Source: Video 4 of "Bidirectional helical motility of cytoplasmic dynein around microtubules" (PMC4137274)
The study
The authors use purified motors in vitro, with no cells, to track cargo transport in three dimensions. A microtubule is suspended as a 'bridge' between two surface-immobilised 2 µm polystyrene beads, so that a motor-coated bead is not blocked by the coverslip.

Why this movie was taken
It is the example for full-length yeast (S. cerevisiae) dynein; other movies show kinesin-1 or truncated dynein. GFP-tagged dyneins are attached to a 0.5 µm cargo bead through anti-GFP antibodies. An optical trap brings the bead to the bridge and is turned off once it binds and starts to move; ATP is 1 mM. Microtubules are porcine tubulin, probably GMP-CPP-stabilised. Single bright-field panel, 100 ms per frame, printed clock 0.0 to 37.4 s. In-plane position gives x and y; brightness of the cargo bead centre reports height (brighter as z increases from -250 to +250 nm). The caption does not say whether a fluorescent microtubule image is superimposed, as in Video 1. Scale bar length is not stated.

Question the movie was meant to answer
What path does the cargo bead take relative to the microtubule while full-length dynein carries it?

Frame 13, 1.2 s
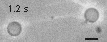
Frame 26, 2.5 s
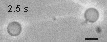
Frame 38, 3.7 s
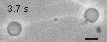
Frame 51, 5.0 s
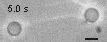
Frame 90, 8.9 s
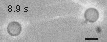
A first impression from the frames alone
One cargo reverses its sense of rotation about the microtubule without letting go. Seen: the bead centre is dark on the flank away from the clock until about 4.2 s, bright on that flank at 5.2-5.9 s, and dark there again by about 6.2-6.4 s. It is then dark on the line near 7.4-8.5 s, bright on the line or slightly to its clock side from 8.9 s, and on the away flank again by about 12.8 s. With the stated brightness-height relation, this reads as a partial turn one way followed by about one full turn the other way, while travel toward the bump-bearing anchor continues. Inference: the sense of sidestepping by the dynein team is not fixed by motor or lattice geometry in this run. A lattice supertwist alone would give one handedness. The weak point is the fast drop near 6 s, which could be a passive swing rather than stepping.

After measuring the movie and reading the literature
Cargo bead reverses its rotation around the microtubule
In one filmed run, a bead pulled by dynein circled its microtubule part of a turn one way and then about one turn the other way while still moving forward, a kind of reversal the authors already counted and plotted.

Two needed tests could not be run: how far a bead swings when dynein holds it without ATP, and a height calibration on raw frames. So the reversal of the orbit is seen; that stepping drives all of it is inferred.

Many motors that walk on microtubules also drift sideways, so a bead they carry spirals round the track. The first reader saw one full-length dynein bead turn one way, then the other, and inferred that the sense is not fixed by motor or lattice geometry.

The observation holds for this bead (one reversal in one run). Side offset and brightness, which reports height, take it from low on the clock side, to low then high on the far flank by 5-6 s, low again by 6.4 s, across to the clock side, high there at 9-10 s, and high then low on the far flank by 13.5 s. As an angle this is +0.65 turn, then -1.16 turn, over 595 and 715 nm of forward travel, with little change over 12 analysis settings. Noise added to the angle left opposite senses in 95% of trials, and the first interval included zero. That comes from wrap ambiguity: swept area, which has none, was opposite in 2000 of 2000.

The same code gives the captioned handedness in 4 of 4 other movies, so Video 4 is right- then left-handed. Turning against the captioned sense reached at most 0.55 turn in those movies, a modest margin below the first leg of 0.65 but far below the second. None carries full-length dynein, and three were read with frames skipped.

The drop near 6 s straddles a compression keyframe and could be a passive swing. Both legs were measured without it. The supertwist, 6400 nm per turn, is too slow and one-way.

The paper already reports this. It counts switches in 8 of 33 rotations for full-length dynein, and Figure 2-figure supplement 4 plots a bead that is right-handed, reverses at about 5 s, then goes left-handed. Reversal positions agree (640 against 605 nm) and the profiles correlate at 0.83, so it is probably this run, though unrelated runs reach 0.80 when freely scaled. The authors exclude tug-of-war and propose that a change in the attached motors causes the switch; this movie does not test that.

The nearest other work opened shows right-handed turning in 32 of 32 ciliary dynein beads and one-way bias in a mammalian dynein gliding assay. Nothing here is new beyond the source paper.

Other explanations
1) Passive swing: about 30% for the 6 s drop itself, and untested; about 6% for the whole reversal, since 8.5 s of ordered opposite turning over 715 nm follows with the drop excluded. 2) Lattice supertwist: about 1%; left-handed with 6400 nm pitch (kinesin 6500 nm), so about 0.1 turn per leg and one sense only. 3) Codec or tracking artefact: about 3%; 4 of 4 other movies give the captioned sense, although the turn count in Video 2 depends on filter and sampling (13.1, 7.1 or 1.4), so absolute counts are less safe than signs. 4) Second microtubule: under 2%; the paper argues each bridge is single and travel is continuous.

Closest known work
PMC4137274 (opened; source, nearest): same motor, same kind of reversal, probably the same run; nothing is left as new. PMC9537190 (opened): ciliary outer-arm dynein beads on suspended microtubules, right-handed in 32 of 32; differs in motor and shows no reversal. PMC4569553 (opened): mammalian cytoplasmic dynein in a gliding assay, side-stepping biased one way; no single-cargo orbit in the passages read. PMC7876049 (abstract only): kinesin-6 beads, persistent left-handed helices.

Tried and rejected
A second change of sense at 15-20 s: not claimed; the same stretch reads +0.75 unfiltered, -0.22 to -0.25 with most filters, and swept area is about 0 (0.15). After 20.5 s the bead stays bright (+15 to +23) and sways about +/-170 nm with no full turn; not read as rocking on top, because brightness saturates above +250 nm and the bridge may tilt. A whole-movie turn count was dropped as filter-dependent (-0.17 in a check, -1.35). Trace matching to the figure is not decisive alone.

